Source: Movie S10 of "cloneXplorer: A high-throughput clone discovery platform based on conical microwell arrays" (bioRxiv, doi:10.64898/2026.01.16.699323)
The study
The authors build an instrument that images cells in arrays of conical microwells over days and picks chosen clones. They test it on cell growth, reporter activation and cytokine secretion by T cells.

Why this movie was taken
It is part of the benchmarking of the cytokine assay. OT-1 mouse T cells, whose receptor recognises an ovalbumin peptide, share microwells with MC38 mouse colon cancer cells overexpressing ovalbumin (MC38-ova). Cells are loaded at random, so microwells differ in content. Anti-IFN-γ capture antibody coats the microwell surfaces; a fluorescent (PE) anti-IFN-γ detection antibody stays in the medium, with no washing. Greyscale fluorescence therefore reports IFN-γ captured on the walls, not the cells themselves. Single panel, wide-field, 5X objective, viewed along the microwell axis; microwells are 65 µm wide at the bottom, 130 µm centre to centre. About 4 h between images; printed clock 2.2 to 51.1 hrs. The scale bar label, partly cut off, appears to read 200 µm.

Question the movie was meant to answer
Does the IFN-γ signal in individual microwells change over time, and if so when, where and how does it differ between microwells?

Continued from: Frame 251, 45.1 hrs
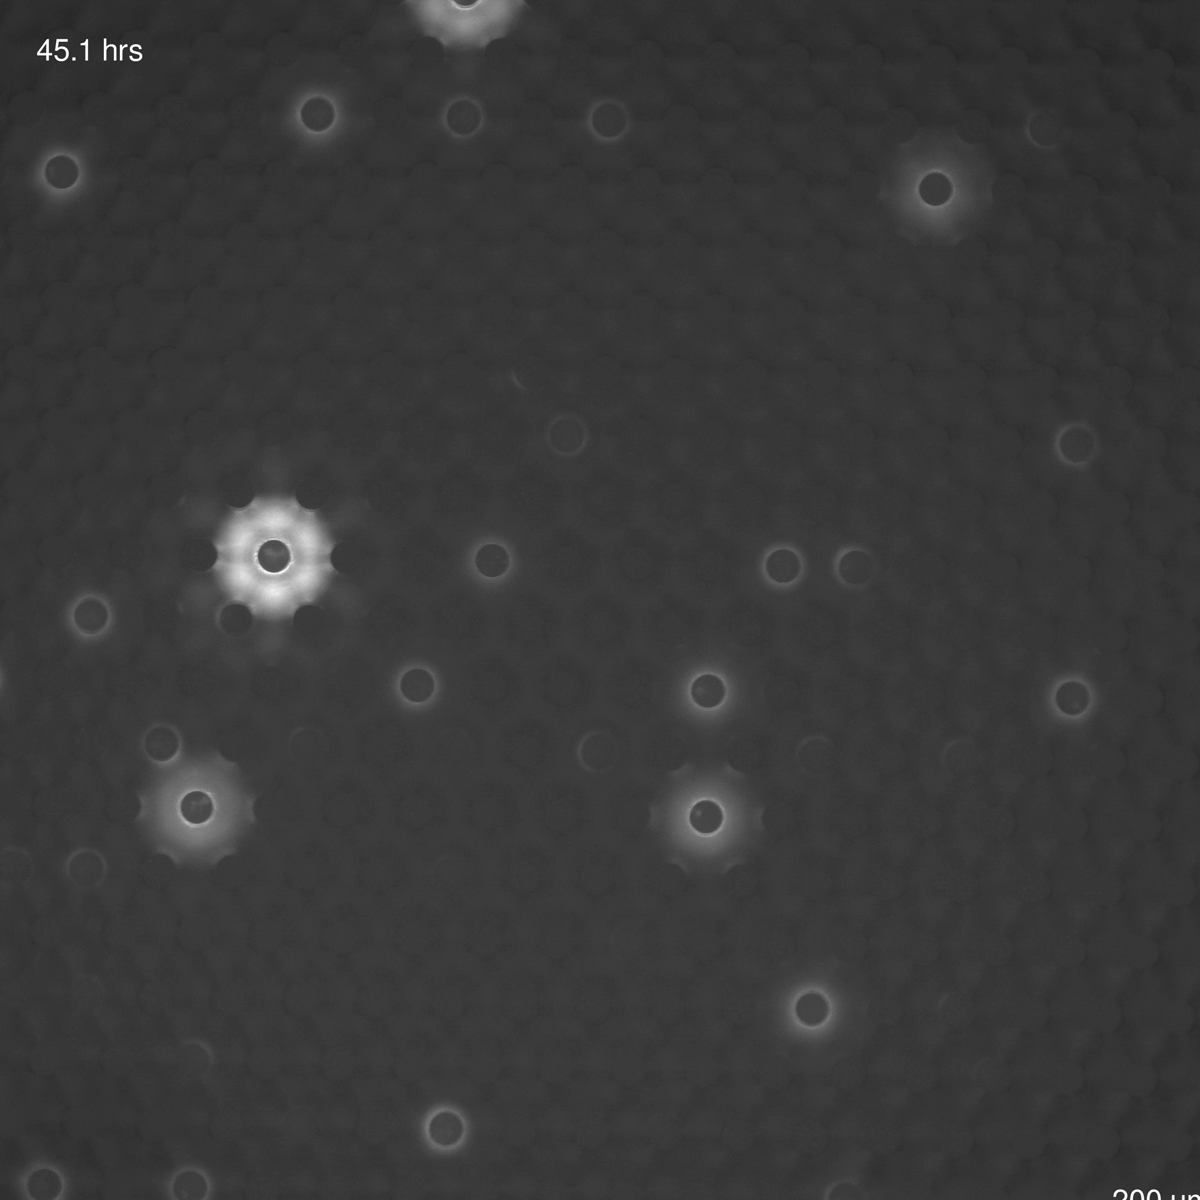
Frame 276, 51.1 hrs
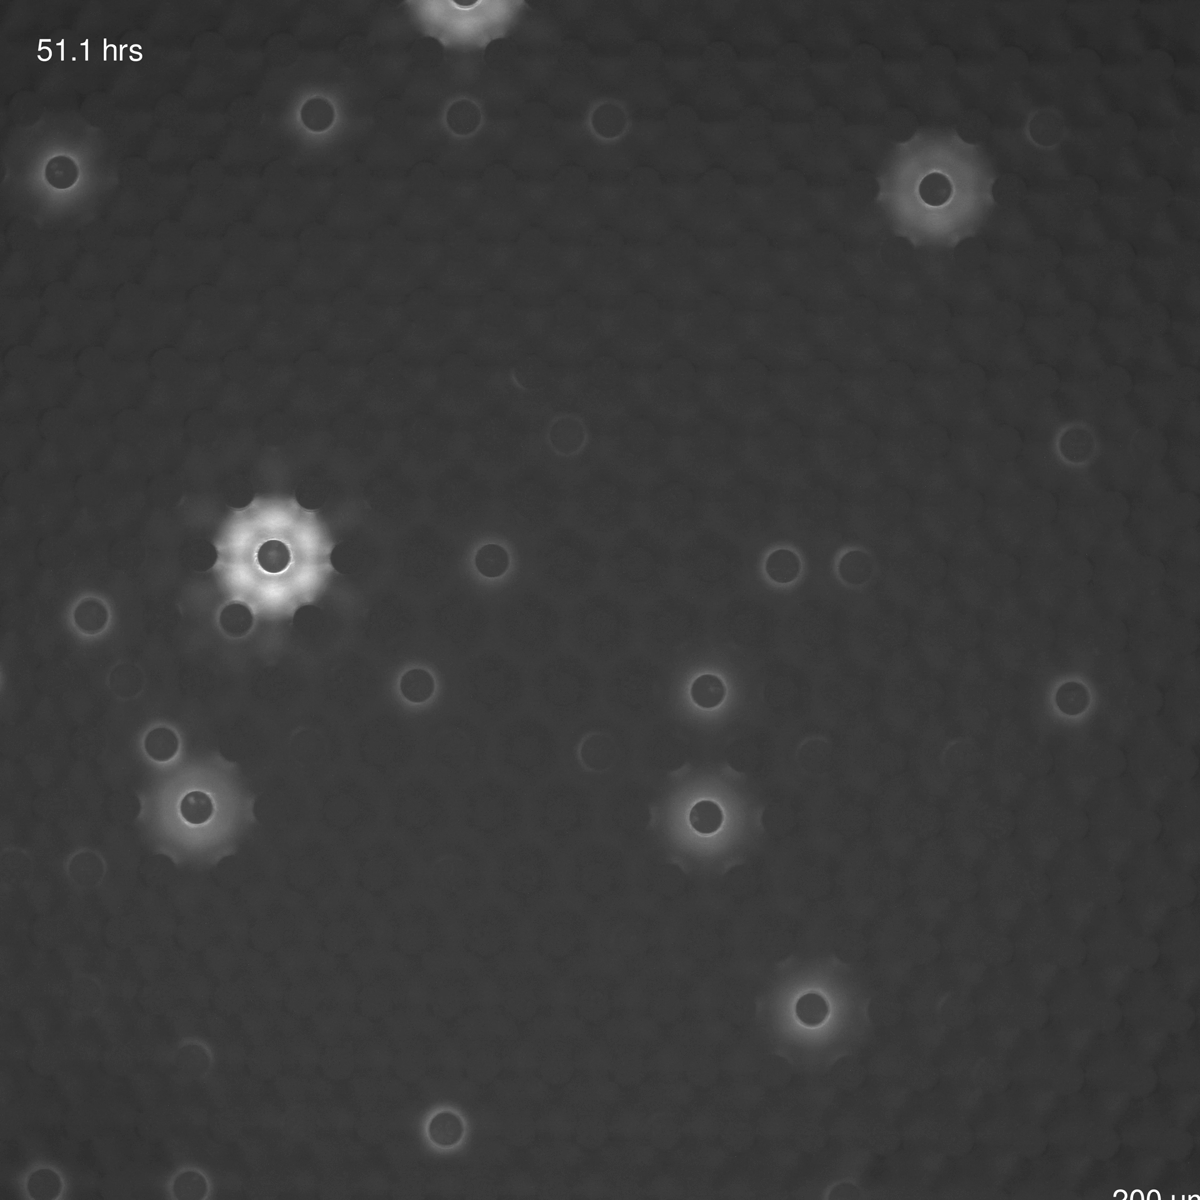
By 51 h, late OT-1 secretors are still active, so new capture has shifted from the early leaders to other wells. The late-surging well keeps rising: captured IFN-γ now fills its cone wall and sharply outlines the neighbouring floors. The second late ring's halo doubles and an old compact ring gains one, so a compact ring need not mean finished secretion, as I suggested at 33 h. Beside the brightest well, the neighbour's arc closes into a ring, strengthening the case for its own secretor. The ring beside one of the other haloed wells, until now brighter only on the facing side, roughly doubles on its far side too, so its own T cells have probably joined in. A very faint new ring lies between these two wells.

The brightest well's ring holds, but the two other early haloed wells lose about 8 to 10%, like the inactive rings, so they have probably stopped adding cytokine. They do so far below the brightest well while other wells still gain, which argues against full capture sites or depleted detection antibody and for slowed secretion, perhaps from lost targets or T-cell exhaustion.

Most wells remain silent. In the same study, OT-1 cells light far more wells when MC38 cells are loaded with SIINFEKL peptide, so too little peptide displayed by MC38-ova cells probably limits recruitment, as well as missing partners.

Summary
OT-1 T cells recognising ovalbumin peptide on MC38-ova cells should secrete IFN-γ, which antibody on the microwell walls captures and PE antibody reports. The signal is thus a local record of secretion, eroded by a slow loss. At 2.2 h no well registers. By 7 h about fifteen do clearly, and by 15.1 h about thirty, as arcs near a probable secretor or as rings at the wall foot. The earliest well pauses from 11 to 15 h, resumes, and by 23.1 h its signal reaches its six neighbours' floor edges, probably because basal capture sites filled and cytokine bound higher up and overflowed. Two other wells repeat this spread by 33 h, and one at the field's edge also becomes strong. From 39 to 51.1 h a formerly faint well surges, another ring gains a halo, and an old compact ring gains one by 51.1 h. The brightest well holds, while the two other early haloed wells begin to decline. Inactive rings dim together. By the end about 35 of some 300 wells carry their own signal. The silent majority probably lacked a partner or enough displayed peptide: in the same study, peptide-loaded MC38 cells light far more wells.

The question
Yes: IFN-γ signal changes over time, well by well. It is absent at 2.2 h, clear by 7 h, and keeps starting or growing in some wells until 51.1 h. It starts at the wall foot and, in strong wells, spreads outward to neighbours' floor edges. Wells differ in onset, peak and course: early and sustained (brightest well), fast rise then decline, late surge (45.1 and 51.1 h), fixed fading arc, or silent. The movie answers when, where and how clearly. It answers why only by inference: the cells cannot be identified, images are 4 h apart until 27.1 h and 6 h after, and saturation, spillover and signal loss prevent reading signal as secretion rate. Because inactive wells lose signal, a level ring suggests continued capture, not rest.

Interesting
1. Weak wells can become strong a day later: one well is a faint arc from 11 to 33.1 h but fills its cone by 51.1 h. T-cell division, a new target contact or rising MHC class I could explain it; IFN-γ stimulates MHC class I antigen presentation in colorectal cancer cells [PMC9012282]. The switch is certain, the cause open. Track labelled cells and count divisions, and block the IFN-γ receptor on tumour cells.

2. Wells beside strong secretors can start or surge late. A neighbour of the brightest well closes its own ring by 51.1 h, and a weak ring beside another haloed well rises all round after 45.1 h. Spilled IFN-γ may have raised antigen presentation there, but only one of the brightest well's six neighbours responded and other late starters lie far from any halo, so chance is quite plausible. Compare onset rates beside and far from strong wells, with receptor-deficient tumour cells as control.

3. Inactive signals dim alike: most rings and arcs that gain nothing lose about 20 to 25% from 33.1 to 51.1 h, whether strong or faint. The loss per image is similar for 4 h and 6 h gaps while the background stays level after 27.1 h, so bleaching of bound PE at each exposure seems likelier than uptake by cells, though release is not excluded. I am fairly sure of the shared dimming, less of its mechanism. Load cell-free wells with known IFN-γ, and vary light exposure.

